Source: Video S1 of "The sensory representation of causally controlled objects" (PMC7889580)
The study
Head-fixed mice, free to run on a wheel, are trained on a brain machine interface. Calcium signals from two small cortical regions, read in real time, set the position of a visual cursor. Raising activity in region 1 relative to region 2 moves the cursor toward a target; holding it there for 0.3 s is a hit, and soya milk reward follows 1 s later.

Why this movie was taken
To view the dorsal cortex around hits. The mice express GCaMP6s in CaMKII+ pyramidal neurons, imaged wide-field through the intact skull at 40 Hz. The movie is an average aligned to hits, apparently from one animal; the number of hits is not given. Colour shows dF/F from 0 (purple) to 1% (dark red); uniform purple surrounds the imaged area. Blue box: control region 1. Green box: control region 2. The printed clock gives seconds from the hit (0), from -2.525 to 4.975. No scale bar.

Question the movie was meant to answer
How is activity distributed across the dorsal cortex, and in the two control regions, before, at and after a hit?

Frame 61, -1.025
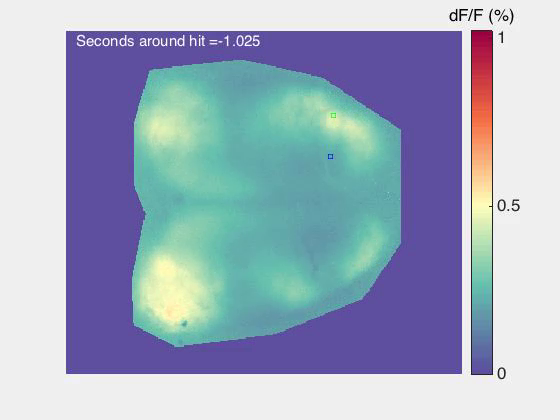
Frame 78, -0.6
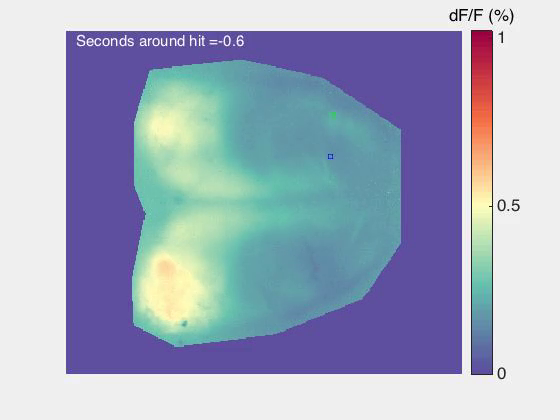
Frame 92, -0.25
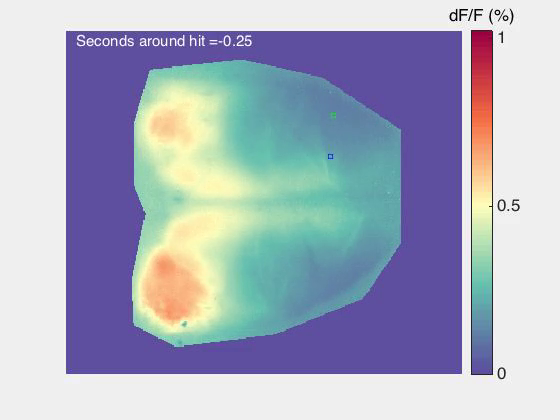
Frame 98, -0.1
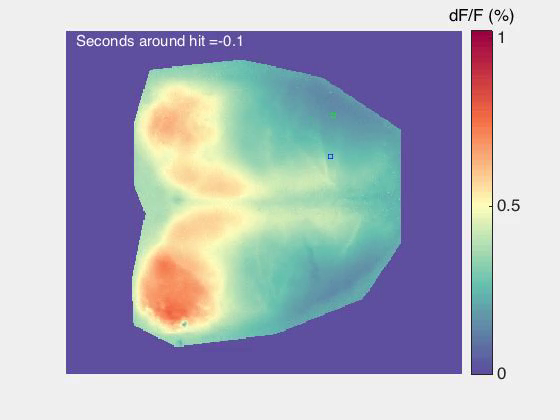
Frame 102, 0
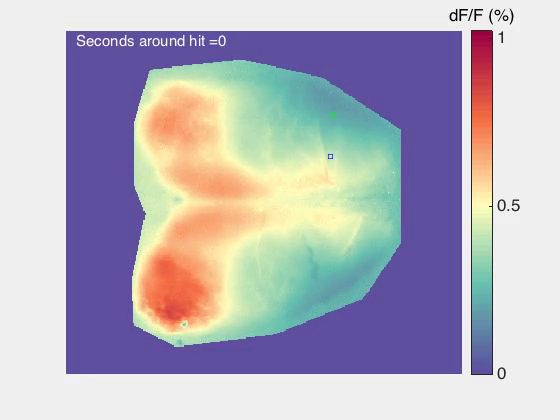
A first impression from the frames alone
A posterior-to-anterior midline network builds before region 1 moves. Seen: while motor cortex is near its minimum, the strips flanking the midline stop falling near -1.1 s and rise from about 0.28 to 0.37% by -0.6 s. Activity then extends forward along the midline from about -0.75 s, and region 1 turns up only near -0.25 s. A steep, almost coronal border separates active posterior cortex from quiet sensorimotor cortex at -0.6 to -0.4 s, and it matches across hemispheres. Known: retrosplenial, visual and cingulate/medial frontal areas are interconnected, and a midline network opposing sensorimotor cortex has been described in rodents. Inference: the animal may reach the target by entering a whole-network state, so that region 1 is carried up as a flank of that network rather than driven selectively. Cursor feedback, expectation or reduced movement could each engage it. An average can turn trial-to-trial jitter into an apparent progression.

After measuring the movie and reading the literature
Hits coincide with a brain-wide midline state
In one mouse's average, strips beside the midline brighten before the control spot does, but the apparent forward spread is well described as two overlapping patterns without a delay, and a similar map recurs between trials with no cursor, although there the control spot itself is not raised.

Before a hit in Video S1, lateral motor cortex, including region 2, fades while strips on both sides of the midline rise. By the movie's own colour bar the retrosplenial strips bottom near -1.1 s and climb from about 0.28 to 0.38% by -0.6 s; medial frontal strips turn near -1.0 to -0.9 s; region 1 turns near -0.7 s and is visibly rising by -0.35 s. The observation holds, with region 1 turning earlier than stated and the border a bilateral slope, not a step.

A travelling progression is not supported. Two patterns hold 99.7% of pre-hit variance. Region 1 is reproduced by an undelayed mixture of retrosplenial signal and region 2 (R2 0.97), best delay about zero, and the scan recovers planted delays. Against this, deconvolved half-rise times remain ordered and the fit leaves a small structured residual. Single-hit onsets could not be measured, so trial jitter stays open.

The network-state idea survives in a narrower form. Video S3, apparently the same mouse, gives independent frames. The Video S1 hit map matches 11 of 12 near-hit frames in sign but 2 of 20 post-reward frames. It also matches 40 of 47 frames with no cursor, over 4 s from a hit, and high region 1 minus region 2, against 45 of 185 other no-cursor frames. Selecting on that difference contributes to this. In those frames, however, region 1 is not raised (0.42 versus 0.40; 21 of 47 above median): region 2 is low and retrosplenial cortex high. So the state accounts for region 2's fall, which makes up most of the pre-hit cursor signal, but not for region 1's rise. At hits region 1 exceeds the prediction by 0.13 and its mirror by 0.10, a bilateral medial frontal addition; region 1 minus mirror is no larger at hits (0.057, 12 frames) than elsewhere (0.049, 423 frames).

Cursor feedback probably adds posterior activity (0.73 with cursor, 0.61 without). Running was lower near hits in 12 frames, though the paper's run traces are flat before hits. Light was 470 nm only.

It does not generalise: in Video S2 region 1 rises before retrosplenial cortex and the medial frontal strip stays low. Figure S3 shows control regions decorrelating in the task, against one fixed axis.

The source paper states the lateral sweep and region 2 depression and plots posterior-high task maps; PMC13609482 reports the same two strategies. What is left is a one-mouse case of a known kind. Cause and intention are untested.

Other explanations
1. Visual feedback from the approaching cursor as main driver of posterior activity (about 20%). For: R1-R2 rises from -1.9 s, display latency is 300 ms; RSP in top-R1-R2 frames is 0.73 with cursor, 0.61 without; the map match is commonest at cursor position 7 (fraction 0.67 of 6 frames). Against: 40 of 47 no-cursor frames match in sign. It probably adds amplitude.
2. Real posterior-to-anterior wave, or RSP driving R1 (about 8%). For: ordered raw minima and ordered deconvolved half-rise times. Against: best delay about zero in the lag scan.
3. Trial jitter producing the order (about 10%). Not excludable here.
4. Reduced movement (about 7% as main cause). Run height versus hit pattern: -0.24 in 423 far frames, -0.10 with cursor on; crude measure. Run height was lower near hits (2.4) than just before (5.4), 12 frames each, which favours this rival. Fig S1D run traces are flat before hits.
5. Blood signal: only 470 nm light described. A slow contribution is possible; area-shaped bilateral change within 1 s makes it unlikely as the sole cause.
6. Selection by the hit rule: any area correlated with R1-R2 must appear in a hit average. This is part of the explanation and does not need intention.

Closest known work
Nearest: PMC7889580 (source, opened). Same movie; lateral sweep, R2 depression, bilateral correlation maps and posterior-high/frontal-low task maps already stated or plotted. Left as new: the pre-hit timing of midline strips, the absence of a measurable delay, and recurrence of the hit map in no-cursor frames.
PMC13609482 (mesoscale closed-loop feedback; opened, selected passages). Same ROI1-minus-ROI2 rule, reward-centred maps, mice that raise ROI1 or lower ROI2; V1-retrosplenial correlations rise in rewarded movement-feedback trials. The passages read do not report a midline state carrying the control difference.
PMC9931216 (rat default mode network; opened in part). Retrosplenial node, cyclical network-state transitions; no neurofeedback.
PMC3220684, PMC7142160, PMC13313688: abstracts only; default-like network in awake rodents, learned spread through association cortex, early retrosplenial activity in a context task.

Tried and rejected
Box-interior pixels rejected as contaminated by outlines. A first Video S3 estimate overlapping the outline suggested an ipsilateral-only excess (0.139 vs 0.041); outline-free rings show it bilateral. The earlier claim that R1 is carried up by the same state between trials was rejected: R1 is flat there. Travelling delay not found by lag scan. The first hit map from Video S3 was not cross-validated, so it was replaced by the Video S1 map. The R1-R2 versus RSP-minus-lateral-motor correlations (0.81, 0.88) share R2 and are inflated; R1-R2 versus RSP alone is only 0.30 and 0.25. Video S3 scroll speed first mis-ranged, redone (27, 33); a check returned nothing. The 99 detected hit lines were not hand-checked; Video S3 dF/F scale is approximate.

